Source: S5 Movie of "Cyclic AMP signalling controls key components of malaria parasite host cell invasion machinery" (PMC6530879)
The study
The authors use conditional gene disruption in blood-stage Plasmodium falciparum to ask what cyclic AMP signalling does in the parasite. In the PKAc-HA:loxP line, the gene for the catalytic subunit of cAMP-dependent protein kinase (PKAc) is HA-tagged and flanked so that rapamycin triggers its excision; DMSO is the vehicle-only control.

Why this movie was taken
It is the DMSO control of the PKAc-HA:loxP line, so PKAc is still present. It belongs to a set comparing DMSO- and rapamycin-treated parasites. Purified schizonts (the stage that contains merozoites) were mixed with uninfected human erythrocytes and filmed live. Single panel, differential interference contrast (DIC), greyscale, no fluorescent marker. Images were taken every 150 ms for at least 8 min; the movie file has fewer distinct frames. The printed clock runs from 0:00:00 to 0:08:00, read as 8 min. Scale bar 5 µm. The treatment is not labelled in the frames; it is taken from the caption and file order.

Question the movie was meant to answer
How do merozoites from control parasites behave around erythrocytes, and what happens to the erythrocytes, over the recording?

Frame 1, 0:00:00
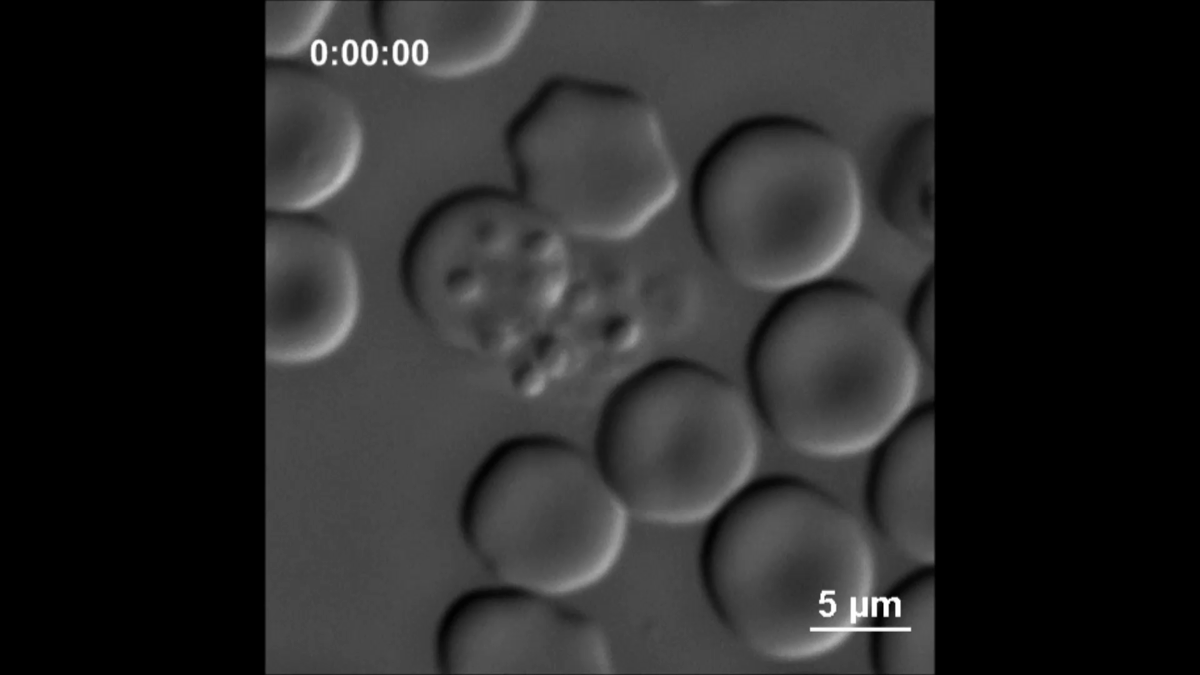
Merozoites, the invasive form of *P. falciparum*, are already free among uninfected erythrocytes here, so egress seems to have happened just before the clock starts. Several refractile bodies, each 1-2 µm across, lie over one rounded erythrocyte and spill beside it, among faint material that is probably residual membrane from the ruptured host cell. The rounded cell could instead be a partly emptied schizont, but its smooth, complete rim fits an erythrocyte with merozoites on its surface. DIC shows only refractive gradients, so attachment and overlap cannot yet be separated.

From other work, a merozoite binds loosely, deforms the erythrocyte, reorients its apex, and discharges micronemes and rhoptries. AMA1 and the RON complex then form a tight junction through which the actomyosin motor drives it, usually within a minute. The erythrocyte often shrinks into a spiky echinocyte afterwards and later recovers. PKAc phosphorylates, among other targets, the AMA1 cytoplasmic tail, and this control retains the kinase, so the film tests what merozoites do with cAMP signalling intact.

The neighbouring erythrocytes are mostly smooth and round. One touching the cluster is angular, which may be an early response or a pre-existing shape; no entry can be judged from one frame.

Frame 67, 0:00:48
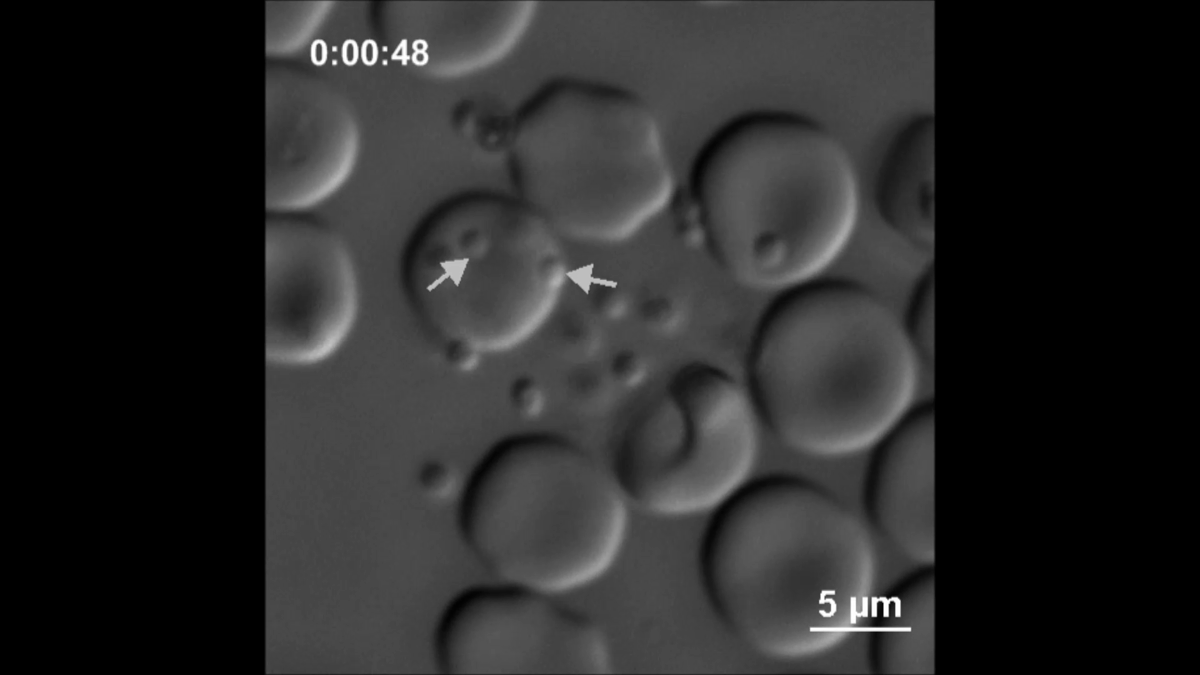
The released merozoites have scattered and are testing nearby erythrocytes, and two now appear to be entering the rounded cell. One merozoite still bulged that cell's rim outward at 0:40, was level with the rim by about 0:43, and is now fainter. The second, fixed on the face of the cell, has also lost contrast. The authors' arrows mark both. This pace fits motor-driven entry through a tight junction, though DIC cannot prove enclosure. A third merozoite dented the same rim at 0:37 and was gone within about 2 s, so contact alone is reversible. The cell's complete rim after the merozoites cleared supports its being an erythrocyte, not a schizont.

A neighbouring erythrocyte, touched by merozoites from about 0:23, showed only a slight dimple at 0:40 but is now deeply folded. This is probably pre-invasion deformation, which in other work depends on ligand binding and the parasite's actomyosin motor. Merozoites came and went on the angular erythrocyte without much changing its shape, so its angles were probably pre-existing. A dark granular body, probably the haemozoin-containing residual body, has drifted away with a merozoite alongside.

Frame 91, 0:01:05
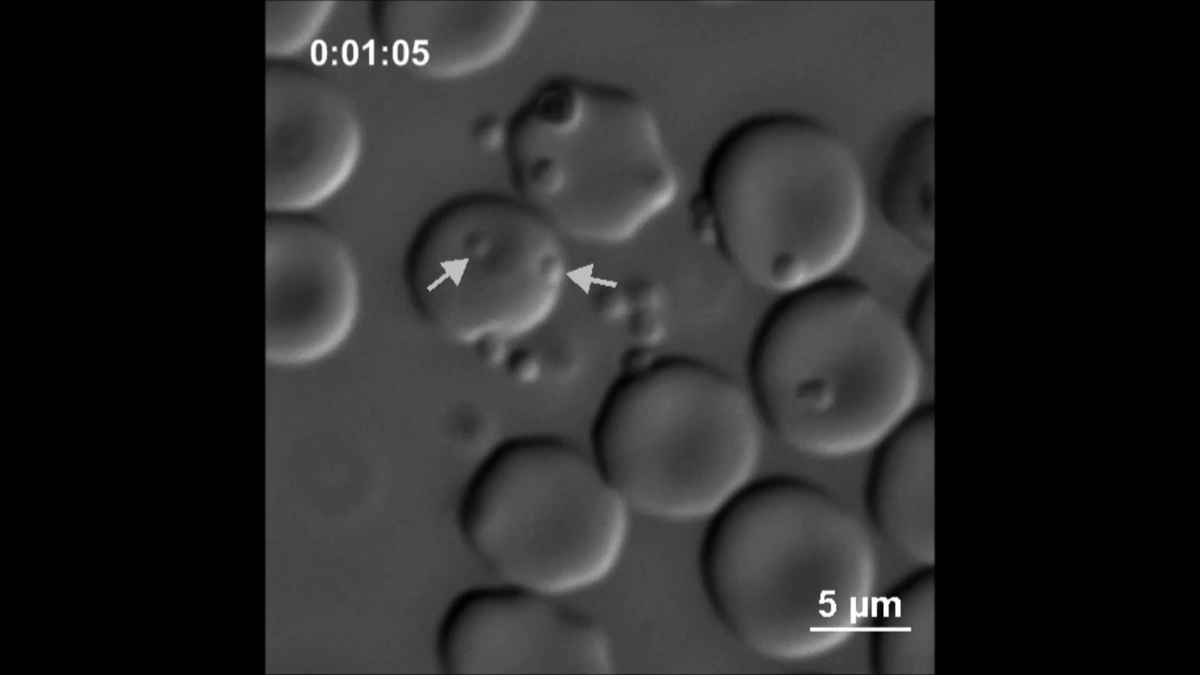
The two arrowed parasites now seem to be settled inside the rounded erythrocyte: they keep their places for the whole interval while free merozoites nearby keep moving. Firm attachment to the surface would hold them too, so DIC still cannot prove completed entry. The host itself has begun to narrow, from about 8.0 to 7.6 µm across. This fits membrane being drawn into new vacuoles; in other work, erythrocytes lose surface area in steps and start to round as soon as parasites enter (PMC8206130). By 1:05 its lower rim is scalloped where another merozoite presses on it, probably local deformation by that parasite.

The deeply folded erythrocyte largely reopens by 0:50 and is round again by 0:56, as an elastic spectrin-supported membrane would allow once the load is released. A merozoite remains at its rim without visibly entering, so strong deformation has not yet led to invasion here.

Other merozoites are still sampling hosts. Several hold on to the face and rim of the erythrocyte beyond the angular one without yet creasing it. Another reaches the neighbouring erythrocyte's edge and shifts onto its face between 0:53 and 1:05, suggesting loose, reversible adhesion, with gliding or passive drift both possible.

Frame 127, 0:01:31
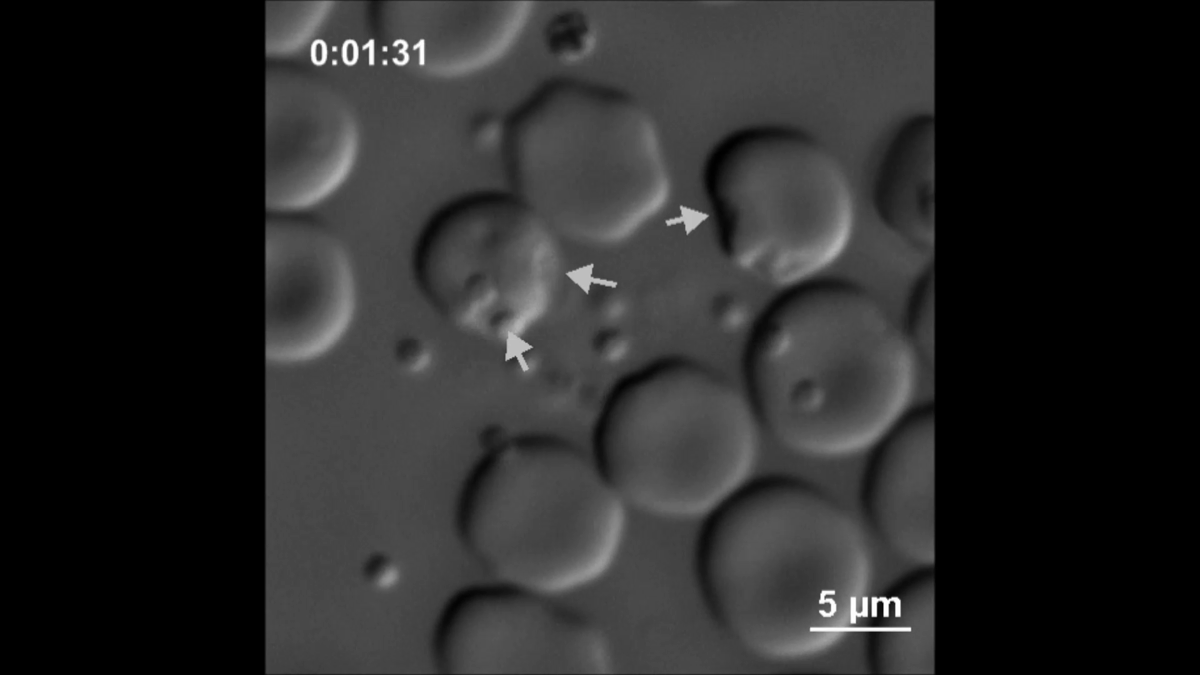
The merozoites now appear to be invading two more erythrocytes, while another parasite sinks into the first host and that cell abruptly contracts. The erythrocyte beyond the angular one, the second host, creases sharply by about 1:08, with one merozoite on its lower face and others at its rim. By 1:22 the arrowed rim parasite has sunk into a notch, consistent with entry. The face merozoite reaches the lower rim at 1:22 and is then lost among ruffles there, so it may have entered or left. At the central erythrocyte, a rim merozoite sinks progressively in one place between about 1:04 and 1:13 and leaves a shallow dent. That favours entry over detachment, and matches the internalisation of about 10 s timed in other work (PMC4344246).

In the first host, a merozoite held at the lower rim since about 1:05 comes to lie inside the outline by 1:31 and is newly arrowed. The cell narrows from about 7.4 to 7.1 µm and its surface mottles within a few seconds. Unarrowed merozoites cross its face at this time, so part of the mottling is probably their deformation. Contraction of the whole cell suggests a host response as well, roughly 45 s after the first probable entries; crenation usually starts about 35 s after entry in other work (PMC4344246), where it is linked to rhoptry discharge.

The angular erythrocyte sheds its visitors and stays smooth, so contact alone did not trigger crumpling there.

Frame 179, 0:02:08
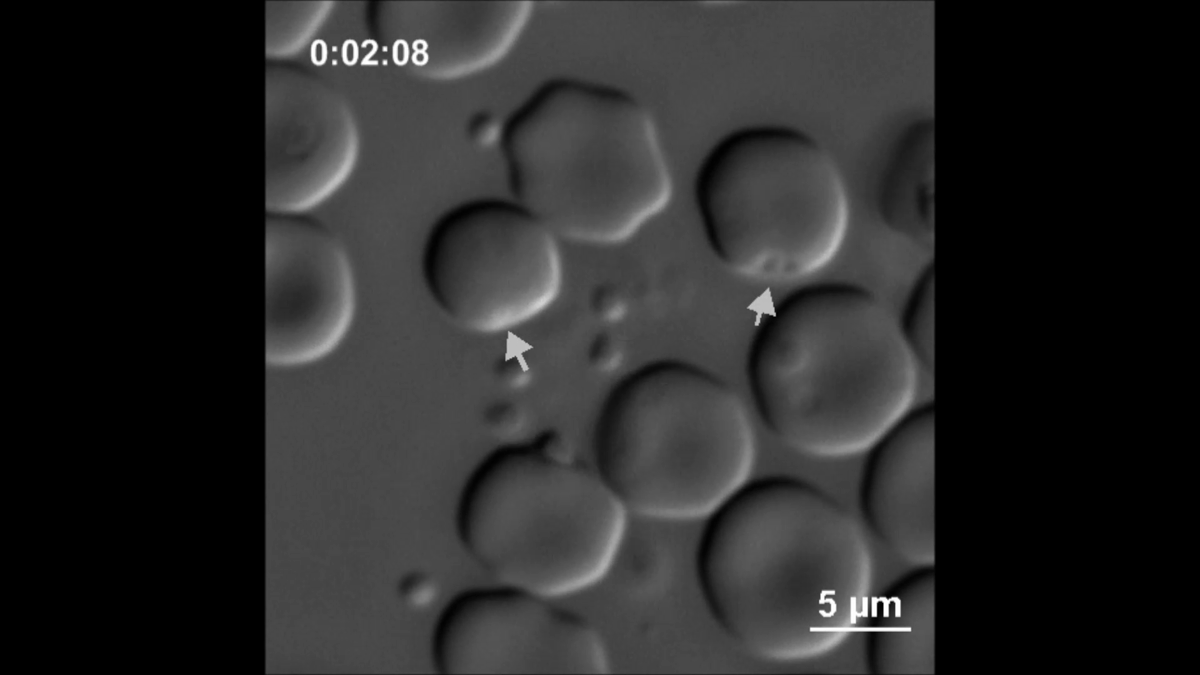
Merozoites appear to complete two or three more invasions here, while the first host tightens into a smaller, rounder cell. On the face of the erythrocyte below the second host, an arrowed merozoite's visible outline narrows progressively and has largely faded by 2:01, as expected if a tight junction were passing over it. A second, unarrowed merozoite, lodged at that cell's edge since about 1:28, loses its sharp outline from about 1:38 but stays in place, so it may also be entering. Another merozoite reaches the second host's lower rim by 1:43 and lies within it by 1:55, while that cell's notch relaxes. Ring-like outlines were already present inside this rim at 1:39, leaving an earlier entry there possible. The first host's arrowed rim parasite stays as a small ring just inside the rim until about 2:01, then fades.

The first host loses its ruffles and shrinks from about 7.1 to 6.6 µm across, with no spikes, so its mottling was transient. The smaller outline may reflect water loss, sphering, or membrane taken into parasitophorous vacuoles.

Merozoites visit the angular erythrocyte and leave again. On the lower erythrocyte, one arrives by 1:48; the rim is sharply kinked by 1:56 and kinks again at 2:08, probably early pre-invasion deformation.

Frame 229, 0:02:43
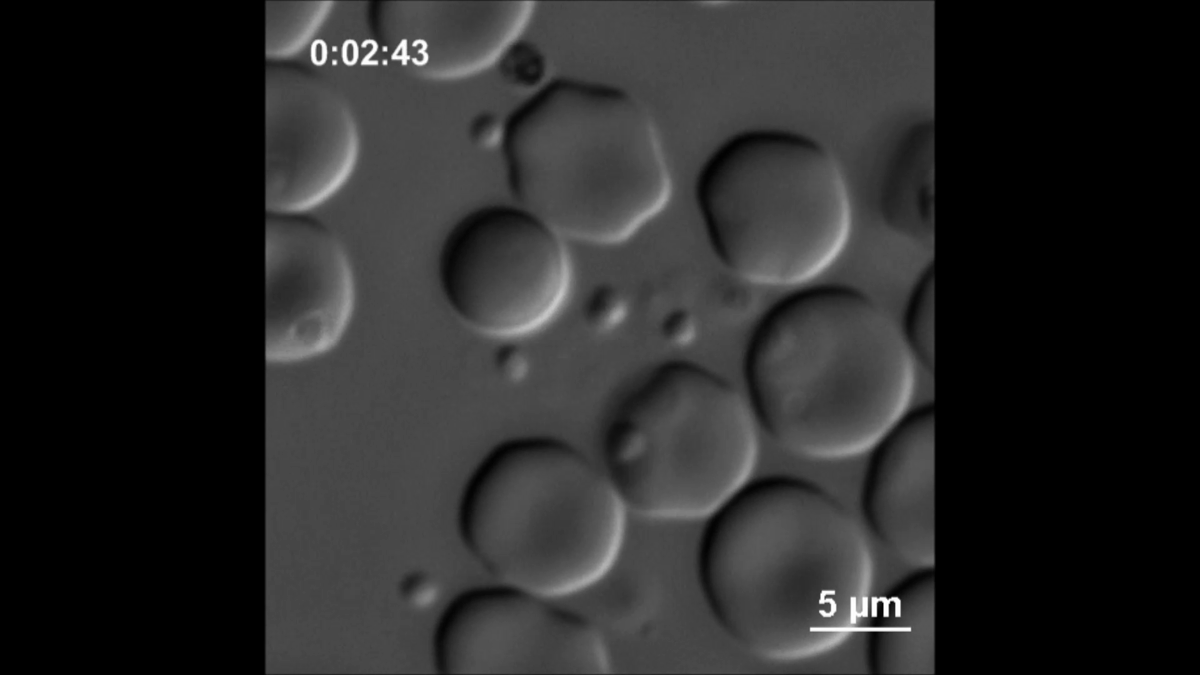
A merozoite abandons the lower erythrocyte after deforming it. The kinked rim relaxes by 2:14 as the parasite moves along it into the cleft with the central erythrocyte, and by 2:43 it lies over that second cell's edge. The central erythrocyte has meanwhile turned angular and blurred along one side. Because this starts before the transfer and an earlier entry there was probable, it could be a delayed post-invasion response; merozoite-driven deformation or tilting is also possible.

Another merozoite travels about 9 µm in 17 s to an erythrocyte at the field's edge. Gliding, Brownian movement or local flow could each carry it that far; the free merozoites that barely move do not exclude flow, because they may be stuck to the coverslip. Its new host is distorted at 2:32, and by 2:43 the parasite occupies a ring-like pit, possibly early entry.

The second host's arrowed parasite fades by 2:32, consistent with completed entry. In the host below it, a ring-like body appears near the arrowed entry site from about 2:27 and holds its place, as an enclosed parasite would. The first host is now smooth and slightly smaller, with even shading suggesting sphering, which again argues against a sustained spiky echinocyte stage so far.

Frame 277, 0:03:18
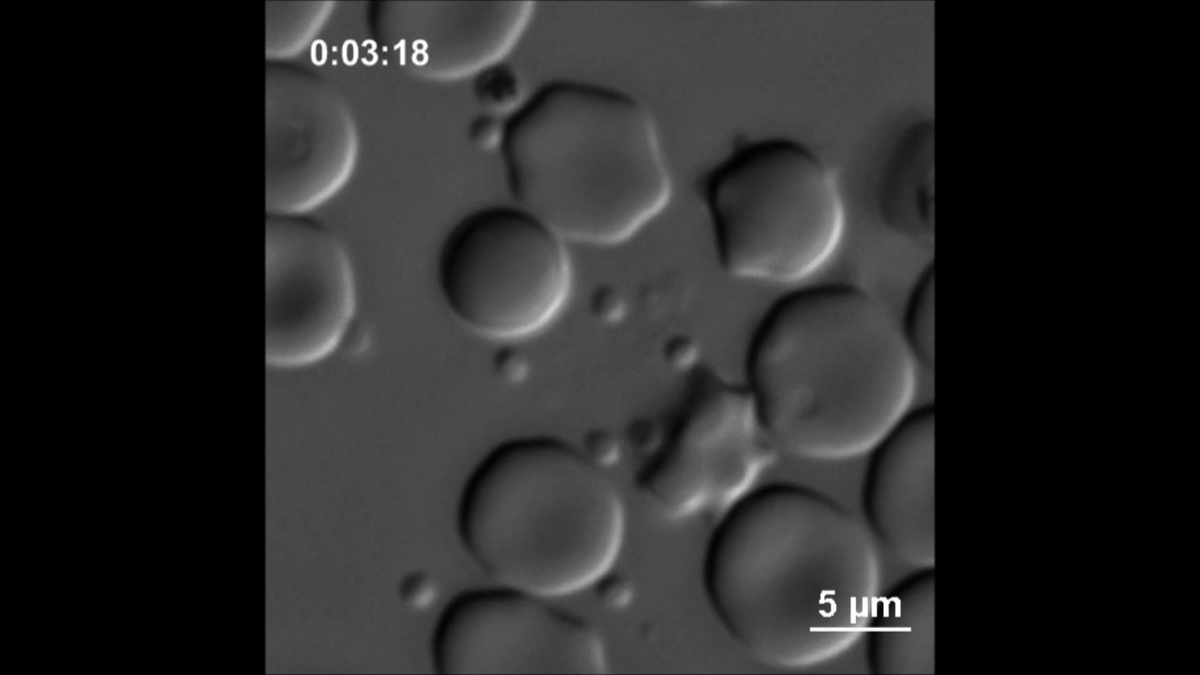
Two erythrocytes that probably took in parasites earlier now become echinocytes. The second host starts to dent at about 2:55, carries small spikes by 3:06 and has narrowed from roughly 7.5 to 6.8 µm by 3:18. The central cell crenates gradually until about 3:06, then collapses into a folded, spiky body within 12 s. Its crumpling spreads around the whole rim, while the two merozoites beside it stay outside as the membrane retracts. This favours a delayed response to the probable entry near 1:13 over deformation by those merozoites. Entry need not have finished, because in other work erythrocytes still crenate when internalisation is blocked. The same study found no effect of blocking the calcium-activated potassium channel and favours parasite lipids disturbing the membrane (PMC8206130), so lipid insertion is a likelier cause than ion and water loss alone.

The first host stays smooth. The host below the second one stays round although two small bodies hold fixed places in it, one near its edge and one where the arrowed merozoite faded. Invaded cells therefore differ in whether or when they crenate.

At the field's edge, the erythrocyte folds briefly around the merozoite at 2:47, the pit has gone by 2:50, and a body sits outside that rim by 3:12. Detachment is therefore as plausible as the entry I suggested.

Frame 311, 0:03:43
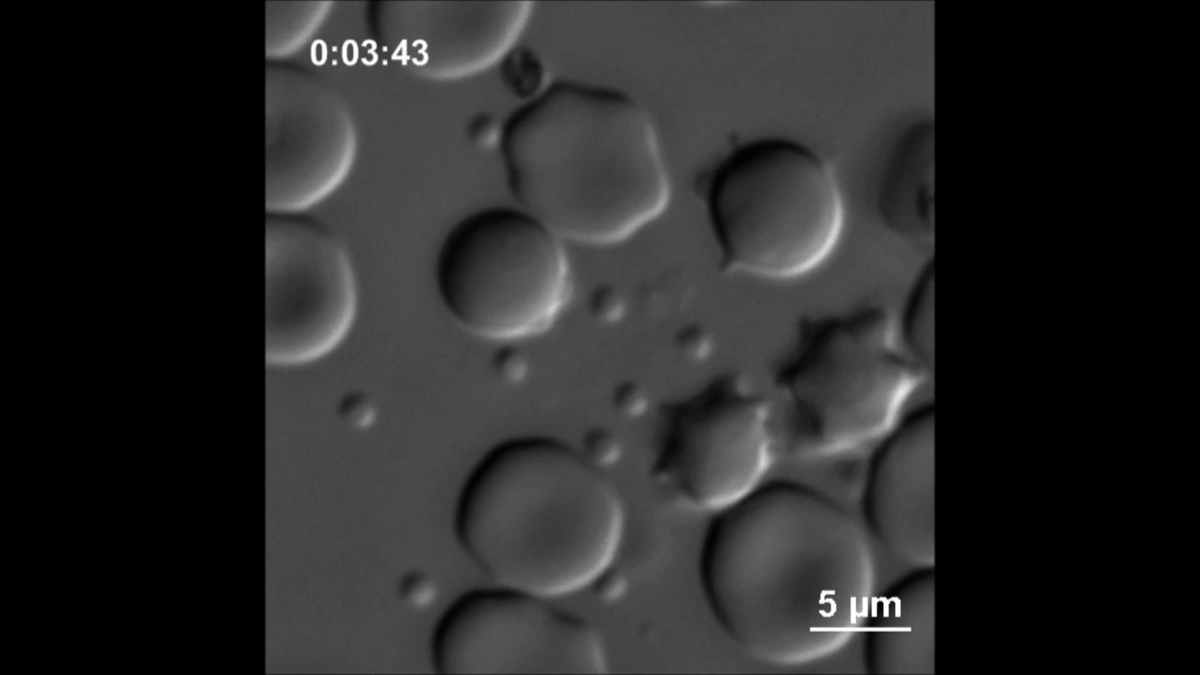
The host below the second one now becomes an echinocyte. Its arrowed parasite seemed to be inside by 2:01, so the delay is about 90 s, longer than the mean of 31-38 s reported for other strains (PMC4344246). The change is abrupt. Its rim turns wavy at 3:30, and by 3:38 the whole cell is spiky and contracted, with a ring-like body still visible inside its outline as the waves begin. A merozoite visible at its lower edge by 3:30 could contribute, but the opposite rim is denting soon afterwards and the membrane retracts from that parasite, favouring a cell-wide response. Lipids discharged by the parasite may drive the spikes by expanding the outer membrane leaflet, as proposed in other work, with loss of cell water possibly adding to the shrinkage.

Echinocytes also remodel: the central cell rounds from a folded body into a compact one with short spicules, and the second host becomes nearly spherical with a few fine projections. The first host's rim develops a small bulge, perhaps delayed crenation or just local distortion.

The merozoite beside the field-edge cell drifts or moves clear, still free at 3:43, further favouring detachment over entry there.

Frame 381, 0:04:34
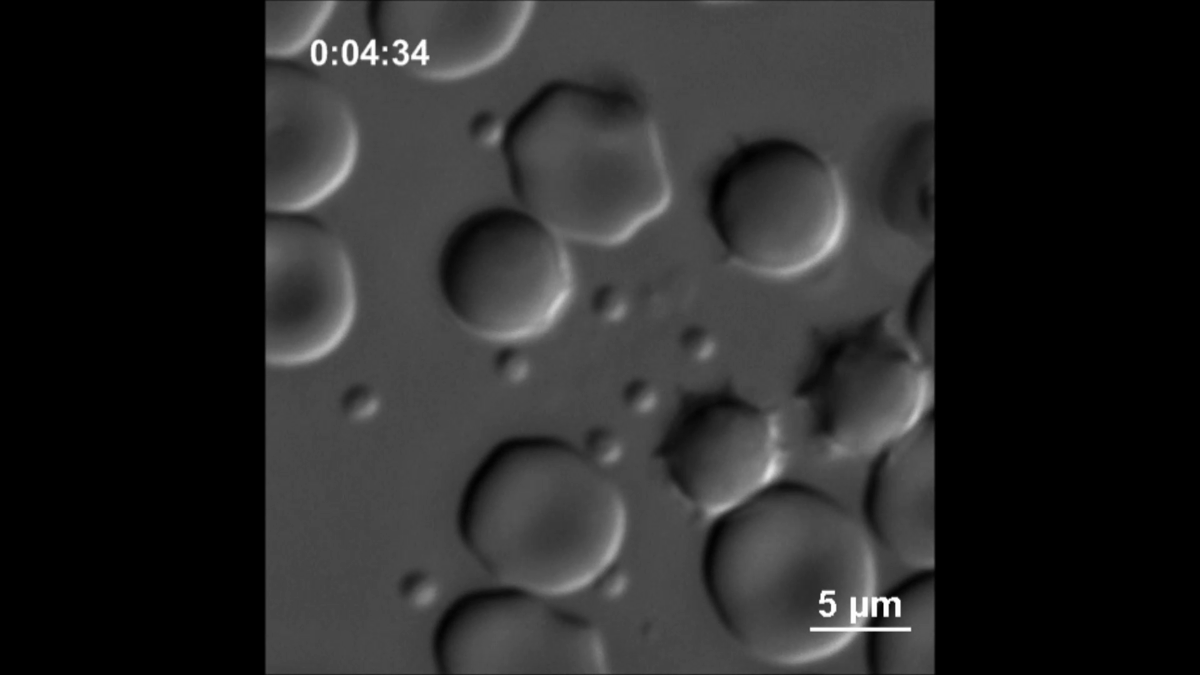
The system is shifting from invasion to host-cell remodelling, with no clear new entry. The last cell to crenate, the host below the second one, draws in its broad lower margin until about 4:16, becoming more compact with sharper spicules. The central echinocyte stays spiky. The second host loses most of its projections by 4:34, leaving a nearly smooth sphere. This could be early recovery, but its disc shape has not returned; in other work, advanced echinocytes can also become spherical as spicules shrink or shed membrane. The first host's bulge flattens, weakening the case for delayed crenation there.

A merozoite in the cleft below the newest echinocyte drops out of focus after 4:13, shows as a blurred body over the neighbouring erythrocyte at about 4:20, and is gone by 4:23. It has therefore probably drifted out of the focal plane rather than entered. Most other free merozoites hardly move, perhaps having settled or lost activity. The non-motile haemozoin body moves several micrometres and passes over the angular erythrocyte, so flow or Brownian motion still carries unattached bodies here.

